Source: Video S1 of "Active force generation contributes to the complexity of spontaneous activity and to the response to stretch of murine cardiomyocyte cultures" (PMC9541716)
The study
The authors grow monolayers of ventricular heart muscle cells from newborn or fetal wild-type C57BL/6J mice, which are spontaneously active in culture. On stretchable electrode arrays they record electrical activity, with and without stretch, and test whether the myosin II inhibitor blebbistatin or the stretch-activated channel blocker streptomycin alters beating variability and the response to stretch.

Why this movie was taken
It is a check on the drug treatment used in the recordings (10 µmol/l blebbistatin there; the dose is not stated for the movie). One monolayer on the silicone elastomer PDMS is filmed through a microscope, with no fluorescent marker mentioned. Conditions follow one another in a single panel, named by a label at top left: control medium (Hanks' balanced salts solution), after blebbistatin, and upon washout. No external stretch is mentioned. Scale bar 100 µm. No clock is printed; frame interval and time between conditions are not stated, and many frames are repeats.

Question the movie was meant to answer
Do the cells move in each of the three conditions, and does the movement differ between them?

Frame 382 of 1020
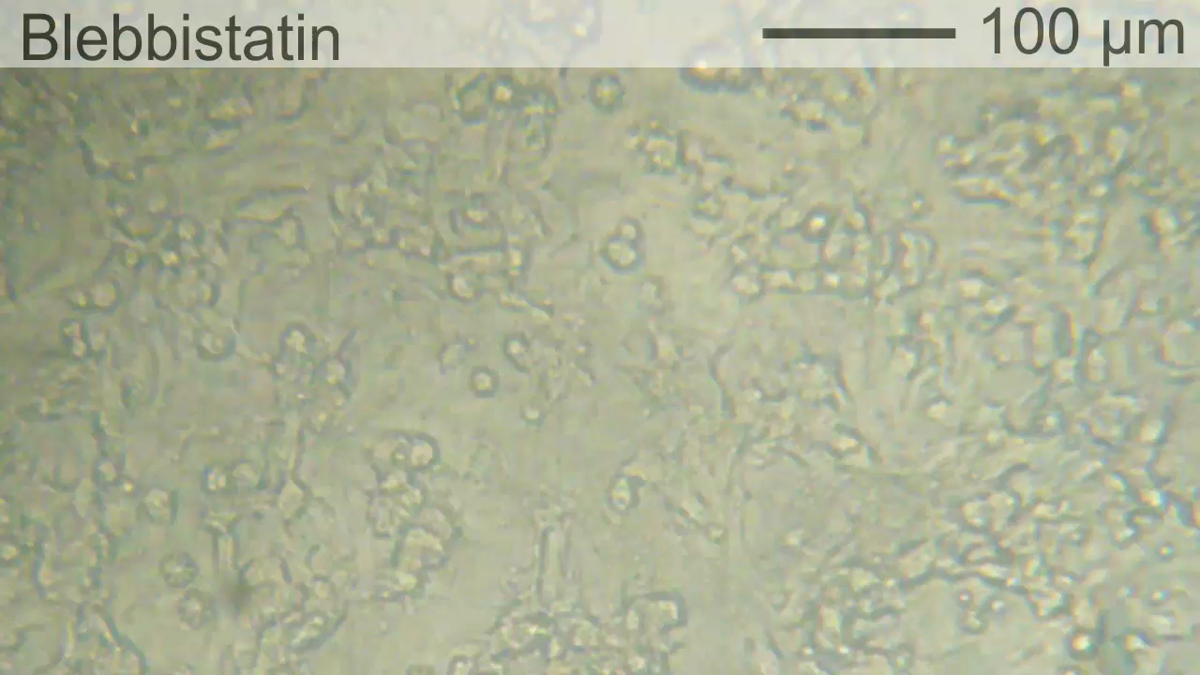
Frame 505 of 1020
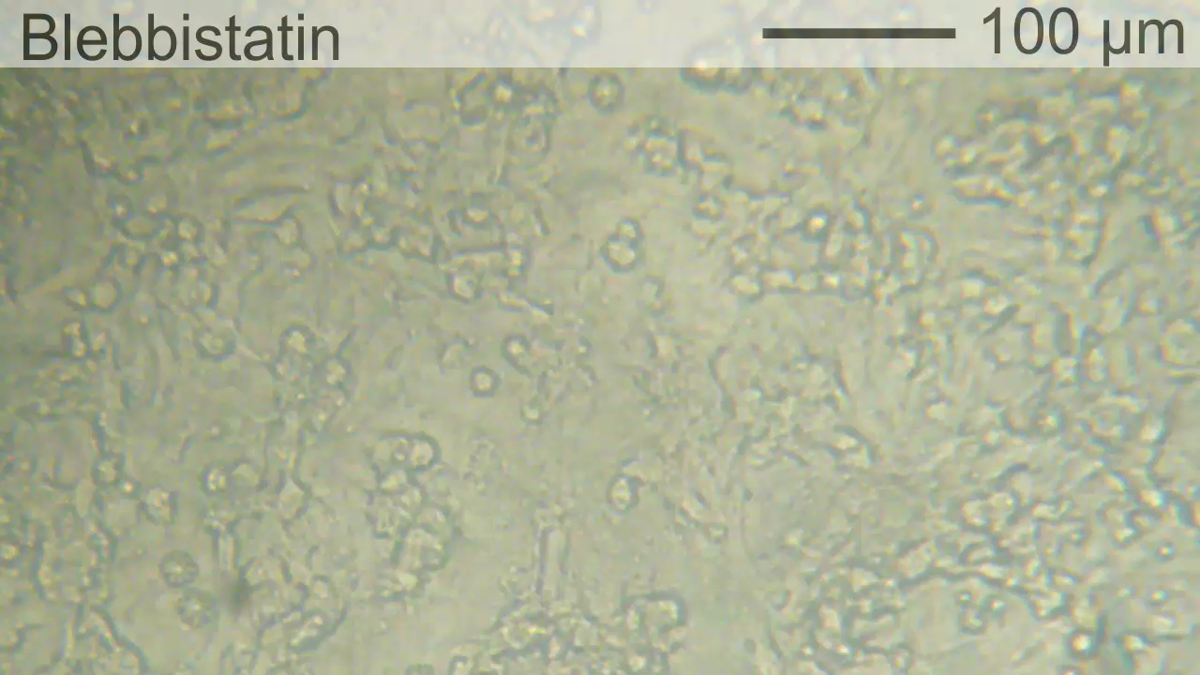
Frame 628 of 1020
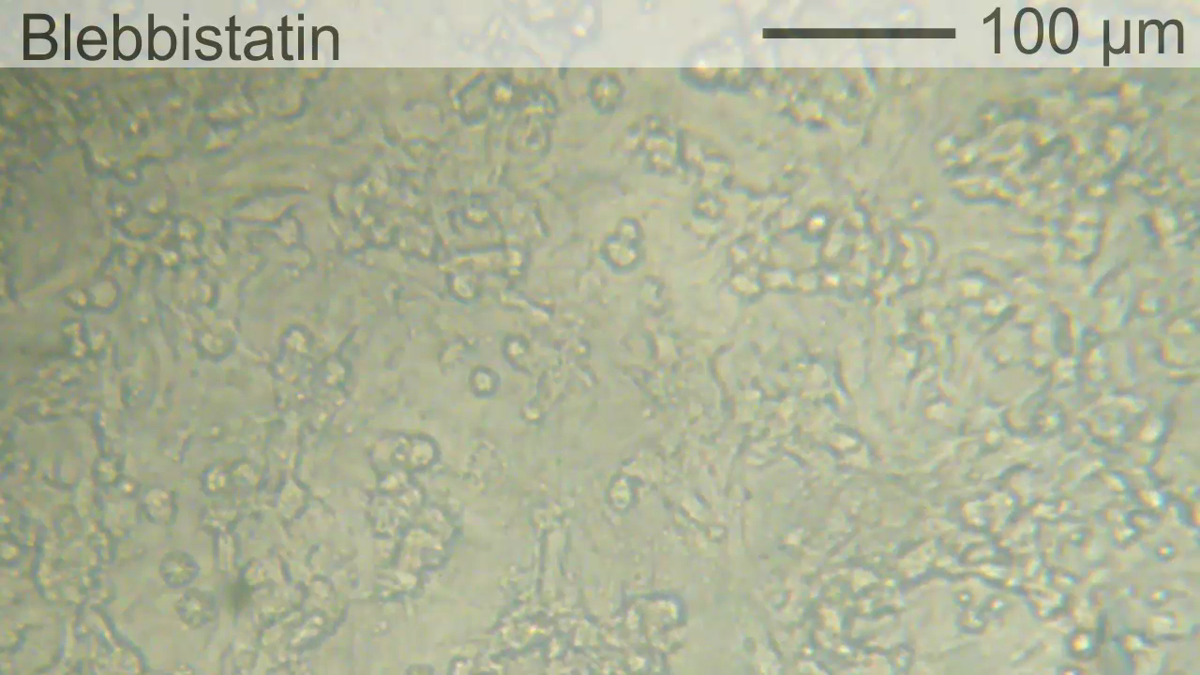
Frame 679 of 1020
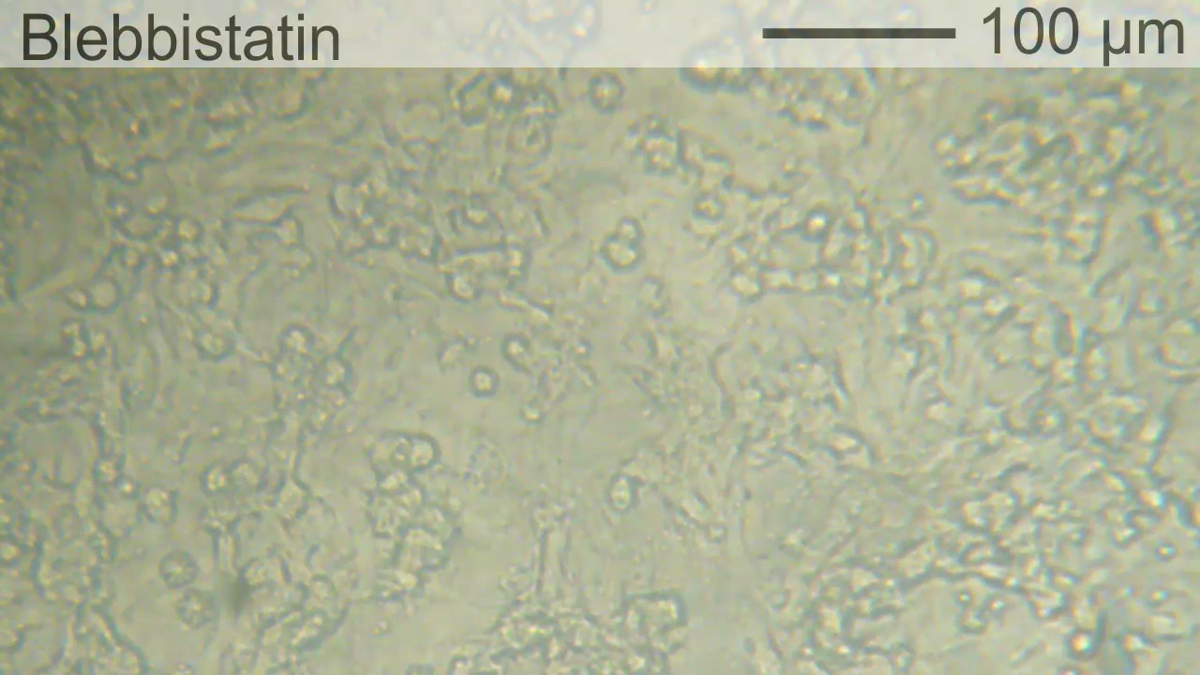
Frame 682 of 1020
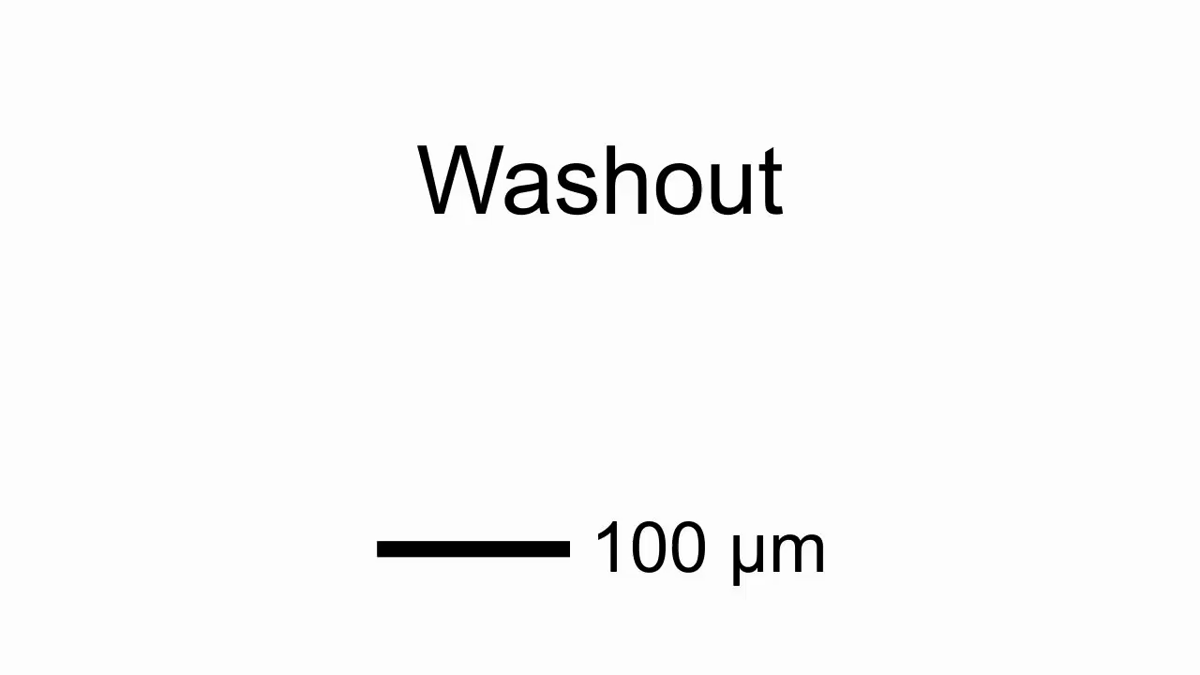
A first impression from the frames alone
A shared residual twitch survives blebbistatin at about a tenth of control size. The sheet looks still to the eye. My displacement notes nevertheless record a faint movement of about 0.05 µm that recurs, keeps the groups and directions of the control beat, and is shared across the field. Uniform scaling of one pattern is what partial myosin block would give if excitation and calcium release continue; patchy drug access would change the pattern. The sheet would then be uncoupled only in part, so stretch-sensitive channels could still feel a small tug on each beat. That matters for recordings in which blebbistatin is meant to remove contraction. The twitch is not visible in the contact sheets and lies near the video's limit.

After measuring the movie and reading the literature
Heart sheet still twitches faintly under blebbistatin
In the one filmed heart-cell sheet, which the paper says blebbistatin stopped fully, a faint rhythmic twitch of about a tenth of normal size remains across the whole view, in largely the same pattern as before the drug, and it is still there after washout.

No fixed sheet, dose series or electrical signal accompanies this movie, and only one monolayer was filmed. The cause of what follows is therefore inferred; the motion itself is measured.

After blebbistatin the sheet looks still, and the paper says contraction was blocked 'fully', telling a referee that the preparation 'does not contract any more'. Yet a small beat remains. When beats are timed in the left half of the field, the right half moves in the control direction in 15 of 15 clean beats under blebbistatin and 14 of 14 after washout, at about a tenth of control size. A typical block moves about 0.06 µm against 0.52 µm.

The movement keeps most of the control pattern: map correlation 0.76 and 0.73, against at most 0.13 when the control map is shifted. All 32 regions keep motion in the control sense, and removing any smooth whole-field deformation hardly lowers the match, which speaks against a passive pull from outside the frame. Burned-in lettering is still. A motionless synthetic sheet passed through JPEG or H.264 shows no such pattern. The same encoding nearly erased small injected motion, so the true size is uncertain and may be larger.

Incomplete myosin block with continued excitation is the best explanation; the paper's electrodes do record continuing excitation under the drug in other preparations. The first reader's 'uniform scaling' is too strong. Regional gain runs from 0.03 to 0.16, and the differences repeat between blebbistatin and washout (r 0.77); about a tenth of strong blocks point the opposite way. Uneven drug action, altered coupling or changed texture could each contribute. The beat is slower and each twitch longer, which temperature, drug or compression could cause. The paper found no change of mean rate in 11 other preparations.

Whether stretch-sensitive channels or pathways feel this residue is untested, as is whether the electrode preparations had it. What can be said is that inspection by eye missed a tenth of the motion here. If the recordings were alike, the paper compared full with strongly reduced force, not with none.

A residual beat under blebbistatin is known in kind. Optical flow in human stem-cell sheets found one about 33-fold smaller at 1 µM (PMC4490343), and rabbit-heart motion falls stepwise with dose (PMC7264405). What is left as new is its presence, with the control map, in the movie offered here as proof of full block. Uncompressed video at several doses with a fixed sheet and simultaneous electrograms would decide.

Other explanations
Compression, keyframe or repeated-frame artefact: under 2%. A synthetic motionless sheet through H.264 gives nothing similar, lettering is still; my encoder is not the authors' encoder.
Focus or lamp flicker: under 2%; colour channels agree, though they share one codec.
Stage vibration: under 2%; field median removed, pattern is local.
Passive tug from less-blocked cells outside the frame: about 5%. A smooth field explains only 6-13% of the residual, and the match survives its removal.
Low dose, precipitation or light inactivation: sub-causes of incomplete block, not separable here.
Patchy drug access alone: unlikely, since 32 of 32 patches keep motion, but it may explain uneven gain.
Slower rate and longer twitch: drug, cooling, playback or compression; cannot tell.

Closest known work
Nearest: PMC4490343 (opened by search terms). Brightfield optical flow of human iPS cardiomyocyte sheets: at 1 µM blebbistatin contraction and relaxation were still distinct, about 33-fold smaller. Same: a measurable residual beat under the drug. Differs: human cells, lower dose, no vector-map comparison, no washout.
PMC7264405 (opened by search terms): rabbit heart, motion falls stepwise over 0.7-2.8 µM, 'very little residual contractile motion' in one legend, called completely suppressed at 2.8 µM during fibrillation; electrical effects reversed on washout.
PMC5746517 (word search found no match; abstract only): mechanism of reduced contractility.
PMC4886532 (abstract only): solubility below 10 µM and light sensitivity.
PMC5805275: no blebbistatin passage.
Left as new: in this paper's own evidence for full block, a residual twitch with the control vector map, uneven in amplitude, also after washout.

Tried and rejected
Raw block motion without high-pass: dominated by codec drift. Focus, gain, contrast, flicker, static text, scrambled, shifted and time-permuted nulls, and a motionless re-encoded sheet did not reproduce the signal.
Results against my reading: injected 3% and 10% motion was nearly lost in my double H.264 encoding (r 0.21 and 0.48), so that test shows the codec does not create the pattern but not that it preserves size; the true fraction could be larger. The weakest patch gain is 0.03; 32 and 34 of 332 strong blocks are opposed. In blebbistatin the rhythm is less regular than in washout (autocorrelation near one beat 0.19 against 0.52). Uniform scaling rejected. Propagation not resolvable.

